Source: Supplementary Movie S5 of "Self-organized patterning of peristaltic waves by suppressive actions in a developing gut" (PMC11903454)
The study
The authors film contractions of the chick embryonic caecum in ex vivo culture and ask how the sites where peristaltic waves start are positioned along it.

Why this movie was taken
To test focal light stimulation. Two E10 caeca from one embryo lie in PDMS canals, with proximal regions P1 and P2 removed from both. Top, ChR(-): untreated left caecum, internal control. Bottom, ChR(+): right caecum electroporated with channelrhodopsin ChR2(D156C)-mCherry. Blue light (470 nm, 40 ms pulses every 30 s) is delivered by a 500 µm optical fibre to D3/D4 of the ChR(+) caecum; the blurred object over it is probably this fibre (unlabelled). White box: D2, not directly irradiated. Distal is inferred to be right. Imaging uses 590 nm light, hence the red tint; no fluorescence reporter is shown. One image per second; the clock runs 00:00 to 03:35, apparently min:s. No scale bar.

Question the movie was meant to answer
How do the two caeca move during pulsed focal illumination, and what happens at D2?

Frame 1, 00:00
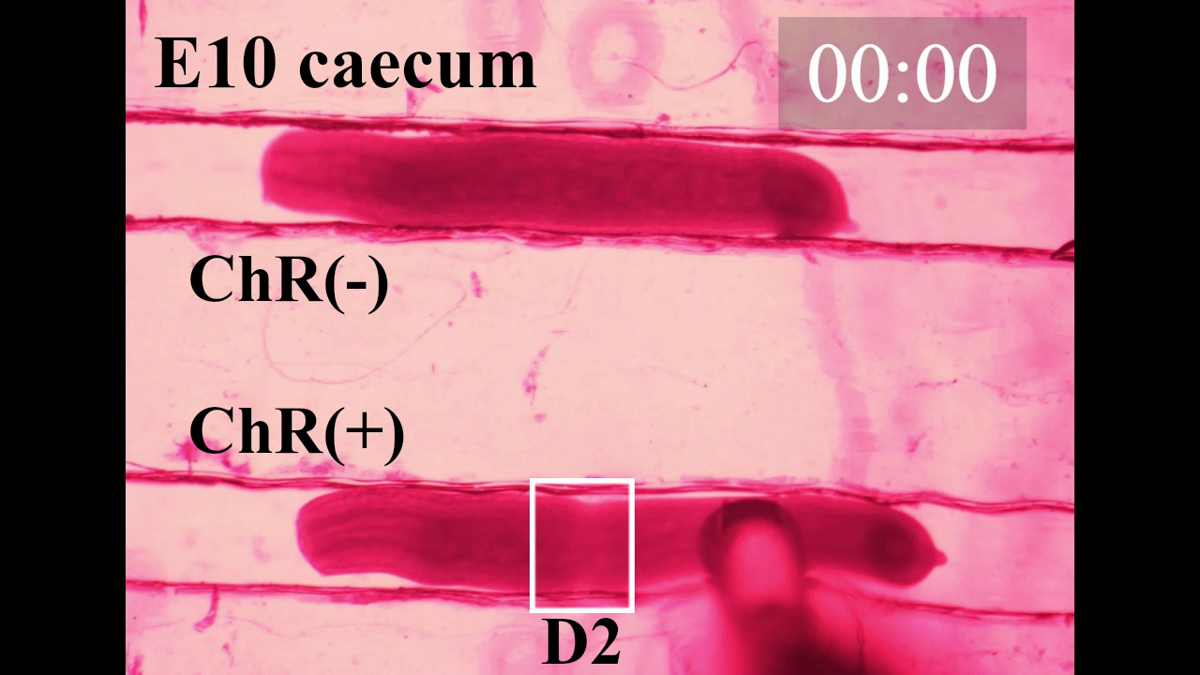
Each caecum is a blind-ended tube in which a mesodermal wall of circular smooth muscle surrounds an epithelial lining. In embryonic chick gut of about this age, other work shows that peristalsis is largely myogenic. Cells in the wall depolarise, calcium enters the muscle, a ring of muscle constricts, and excitation spreads to neighbouring cells, with interstitial cells of Cajal probably helping to set the rhythm. A wave can in principle start at many sites, so the question is what makes one site lead.

The experiment imposes a pacemaker. Blue light opens ChR2(D156C), a slow-closing cation channel, and should depolarise expressing cells in D3/D4, probably muscle and Cajal-type cells. If they drive their neighbours, D2 should contract after each pulse without being lit itself. Removing P1 and P2 takes away any waves starting there, and the untreated sibling caecum reports spontaneous rhythm.

At this moment both tubes are intact, cut open proximally and closed at a rounded distal tip. The control has a nearly even calibre, with no obvious constriction. The ChR(+) caecum is slightly narrower and paler from D2 toward the fibre, which could be local muscle tone, a passing contraction or simply thinner tissue. One frame cannot separate these, nor show whether a pulse has been given.

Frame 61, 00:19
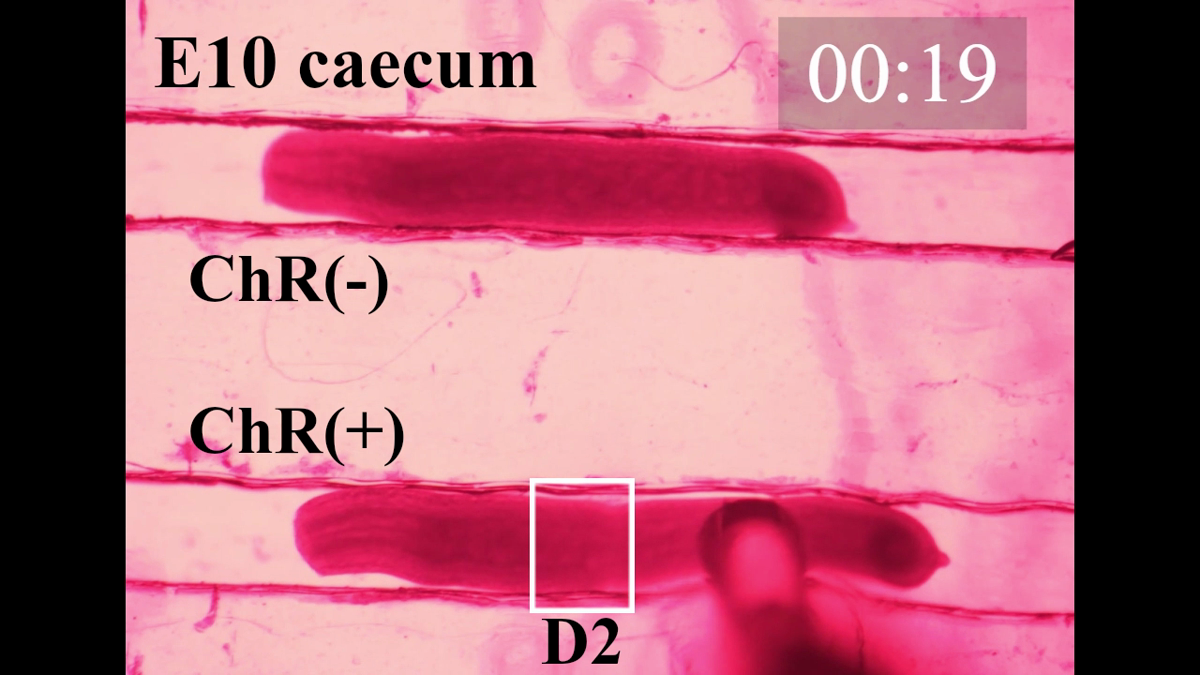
The ChR(+) caecum carries two contractions, one following the other. The first is already in D2 at 00:00: its dent moves proximally across mid-D2 until about 00:12 and then fades near D2's proximal border, so that wave seems to stop recruiting new muscle there. The paleness at D2 was therefore muscle shortening, not thin tissue.

The second begins at about 00:03–00:04 in the stretch between D2 and the fibre. Both of its edges draw inward and its wall pales, most strongly near 00:08, while the distal tip edges outward. It spreads both ways from just proximal to the fibre: a brief narrowing appears distal to the fibre at about 00:11–00:14, and a dent reaches D2's distal border by about 00:17–00:19. Excitation probably passes between coupled muscle cells.

No pulse is marked yet. An unmarked earlier flash or a spontaneous pacemaker beside the fibre could have started it.

The control shows no clear constriction, so the two caeca are not contracting together here.

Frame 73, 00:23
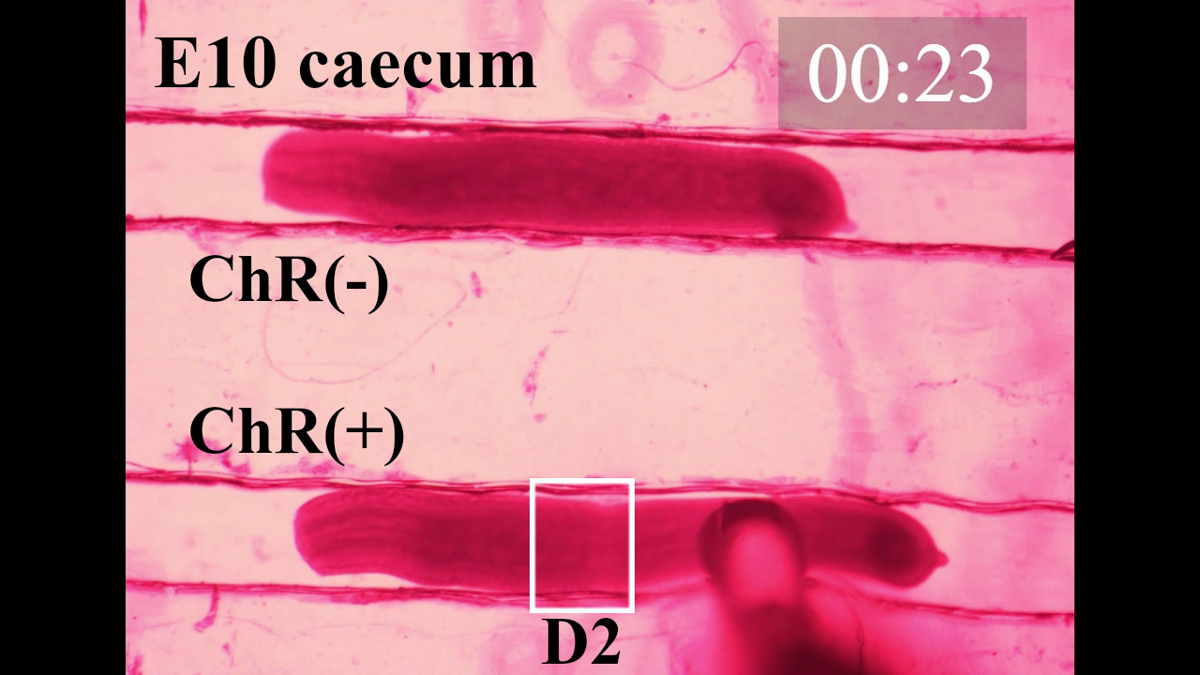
The ChR(+) caecum receives its first marked light pulse, with the label appearing at 00:20, but no new contraction starts beside the fibre by 00:23. The stretch there stays relaxed, the distal tip holds its position, and most of D2 is wide. Only a faint dent at D2's distal border shows, and that is the wave that began beside the fibre before the pulse. The label outlasts the 40 ms pulse, so it marks the event rather than its duration.

A delay is plausible. ChR2(D156C) closes slowly, with a reported open-state lifetime of about 76 s (PMC10245550), so a brief flash should leave expressing cells depolarised well afterwards. Smooth muscle must then admit calcium, activate myosin light-chain kinase and build force. The muscle may also be partly refractory after its recent contraction, or the pulse may have been subthreshold. The fibre hides part of the lit wall, so a small local response could be missed.

The control remains quiet.

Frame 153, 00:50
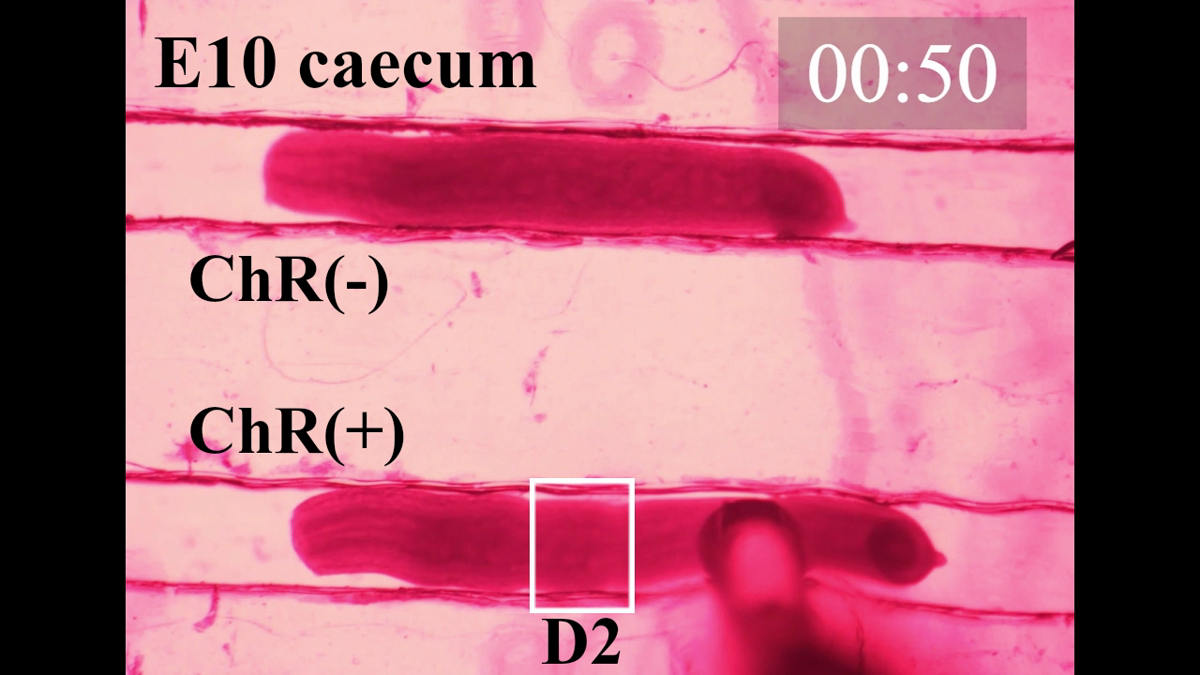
The ChR(+) caecum sends the wave that began before the pulse across unlit D2, while a new contraction starts beside the fibre. The older dent deepens near D2's distal border by 00:27, reaches mid-D2 at about 00:33 and lies near the proximal border by about 00:48. Each muscle ring shortens and then relaxes, and crossing D2 takes roughly 40 s.

The stretch between D2 and the fibre narrows again from about 00:33–00:34, roughly 13 s after the marked pulse, and is tightest near 00:38. It starts just proximal to the fibre and spreads both ways; its proximal limb reaches D2's distal border by about 00:48. This is the first contraction that the marked pulse could have triggered.

The mid-D2 pinch at 00:33 cannot be a response to that pulse travelling from D3/D4, because its wave can be followed back to before the flash. The two contractions beside the fibre are about 30 s apart, so a spontaneous beat remains possible. The control shows no comparable constriction.

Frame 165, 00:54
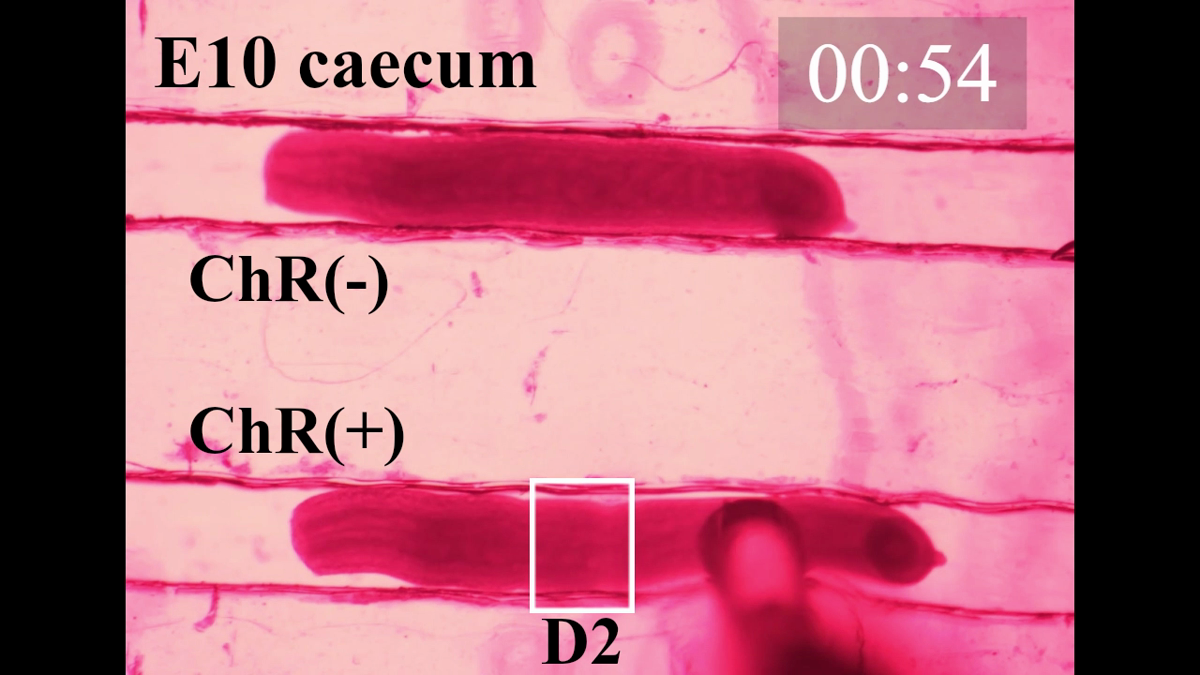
The ChR(+) caecum receives its second marked pulse at about 00:51, roughly 30 s after the first, while one wave leaves D2 and the next enters it. A shallow dent just proximal to D2 is the remnant of the older wave. The dent near D2's distal border, slightly clearer by 00:54, is the wave that began beside the fibre at about 00:34. Mid-D2 lies relaxed between them.

This entering dent is too early to answer the new flash, and it was on its way before the flash arrived. Waves travel so slowly here that two can share this short length of wall, so a contraction in D2 must be traced back to its start before being assigned to a pulse.

The stretch beside the fibre and the distal tip hold their shape. If the light times the contractions, that stretch should narrow next at about 01:04.

The control shows no constriction.

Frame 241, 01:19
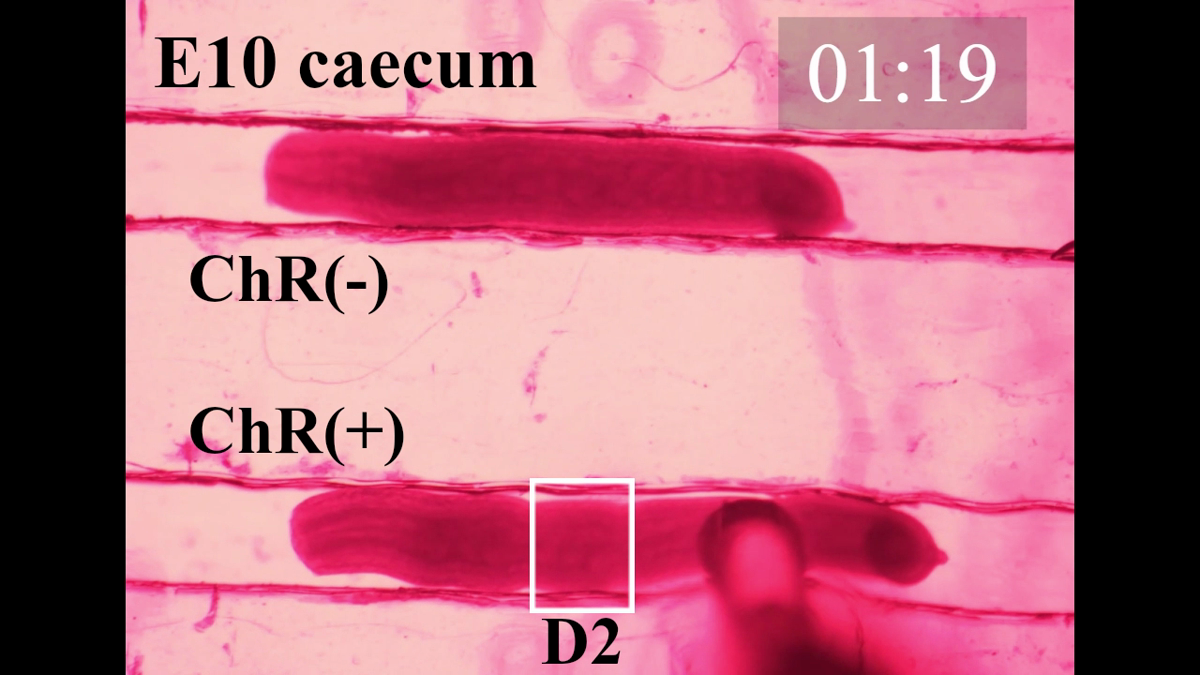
The ChR(+) caecum carries a second wave across D2 while a third contraction starts beside the fibre. The entering dent deepens by 00:58, pinches mid-D2 at about 01:02–01:07 and reaches D2's proximal border by 01:19, so muscle rings again shorten and recover from distal to proximal. The older wave fades just proximal to D2 at about 00:55.

The stretch beside the fibre narrows from about 01:04 and is tightest near 01:08, about 13 s after the second pulse begins. It again spreads both ways, and a faint narrowing appears distal to the fibre at about 01:17.

The wave now in mid-D2 left the fibre region at about 00:34, after the first pulse. If that pulse caused it, the full delay to mid-D2 is about 44 s: 13 s to the first visible narrowing and about half a minute of travel. D2's pinch and the next contraction beside the fibre coincide because travel takes about one period.

The control shows no comparable constriction.

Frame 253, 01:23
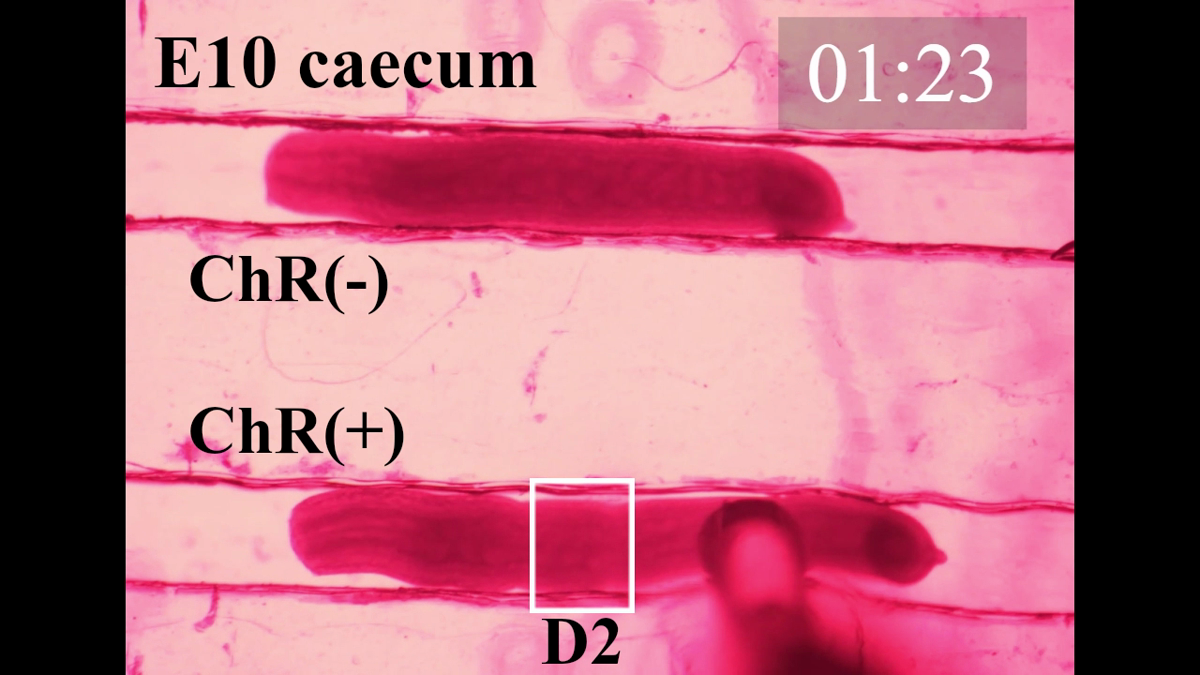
The ChR(+) caecum receives its third marked pulse at about 01:20, again roughly 30 s after the last, with two waves in its wall. The older lies at D2's proximal border, where a shallow dent is passing out of D2. The newer, which began beside the fibre at about 01:04, makes a faint dent at D2's distal border. Mid-D2 stays dark and wide between them, and the stretch beside the fibre and the distal tip keep their shape.

No contraction starts beside the fibre within about 3 s of the pulse. That fits a delay while cells depolarise and the muscle builds force, but also a spontaneous beat whose phase happens to match. The dents at D2 were launched before this flash and say nothing about it.

If the light sets the timing, the stretch beside the fibre should contract at about 01:33–01:35. Because pulses and beats share a period near 30 s, even that would not exclude coincidence.

The control shows no constriction.

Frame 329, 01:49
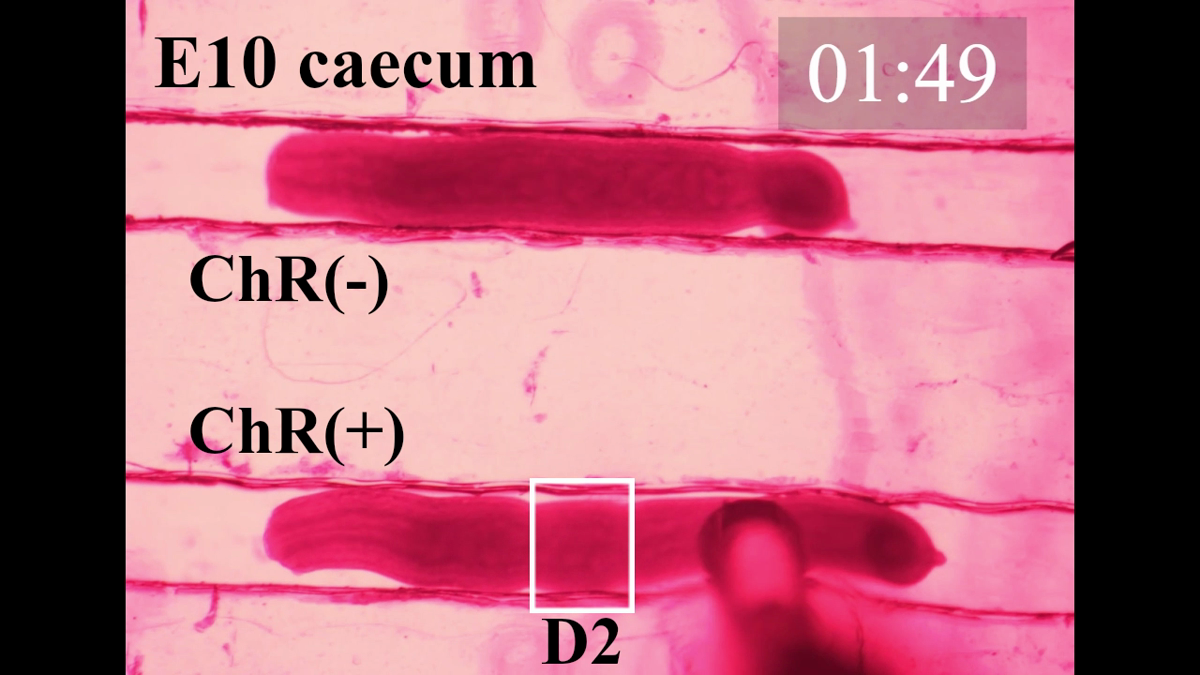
The ChR(+) caecum carries two waves at once and starts another beside the fibre. The older wave, just proximal to D2 at 01:23, crosses the proximal half slowly until about 01:45, then sweeps the last stretch in a few seconds. The cut end is pushed clearly outward at 01:44–01:48, probably because circular squeezing lengthens the tube. The second wave dents distal D2 by 01:31, pinches mid-D2 near 01:36 and nears its proximal border by 01:49.

The stretch beside the fibre contracts from about 01:34, some 13–14 s after the third pulse, and is tightest near 01:38. This matches my forecast. The mid-D2 pinch belongs to the wave that began there one cycle earlier.

The control now contracts spontaneously. Its blind tip deforms by about 01:31, and a ring of muscle narrows just behind the tip by 01:45 and persists at 01:49. The control is therefore contractile, so ChR(+) waves could still be spontaneous, although repeated timing after pulses favours light pacing.

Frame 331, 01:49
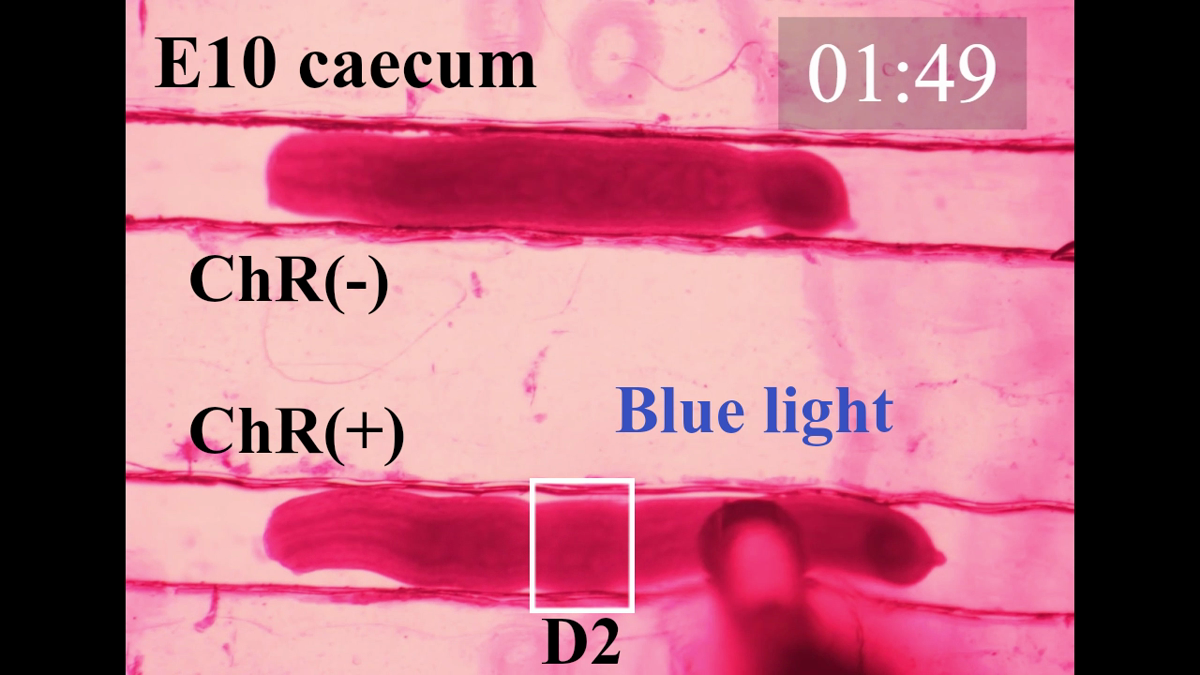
The ChR(+) caecum receives its fourth marked pulse at 01:49, about 29–30 s after the third, and neither caecum has moved yet. The clock has not advanced, so this frame shows the state of the tissue when the flash arrives and cannot reveal a response.

Three parts of the wall are in different phases. Muscle near the cut proximal end is still shortened by the wave that has just reached it. The next wave is leaving D2 at its proximal border, and another, which began beside the fibre at about 01:34, is reaching its distal border. Mid-D2 and the stretch beside the fibre show no constriction, so muscle beside the fibre has probably had time to recover.

The control's ring behind its distal tip was already present before this pulse, so this pulse did not trigger it, supporting a spontaneous origin. If the earlier delay of about 13 s holds, the stretch beside the fibre should narrow at about 02:02–02:04.

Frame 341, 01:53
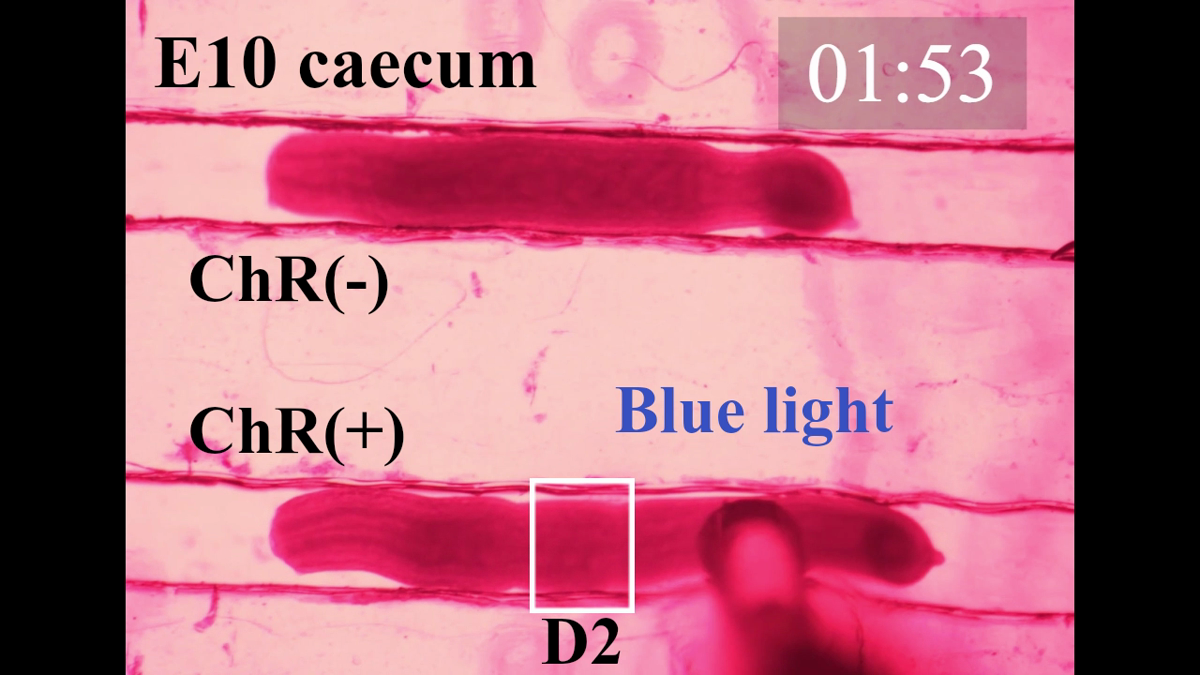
The control caecum is propagating its own wave: the ring of contracted muscle behind its distal tip is spreading proximally. From 01:49 to 01:53 the narrowed, paler stretch lengthens away from the tip, while muscle next to the tip has not yet relaxed. Excitation is therefore probably recruiting new muscle at the proximal edge faster than the first cells can recover. The tip edges slightly outward, as expected if circular squeezing lengthens the tube. Because this ring preceded the pulse and the control is untreated, it shows that a caecum lacking P1 and P2 can still start a distal-to-proximal wave spontaneously. That direction alone in the ChR(+) caecum therefore cannot prove light pacing.

The ChR(+) caecum shows no new contraction beside the fibre about 4 s after its fourth pulse, consistent with the earlier delays. A shallow dent just proximal to D2 is the wave that has left it. The cut proximal end draws back, probably by elastic recoil as the outgoing wave fades there.

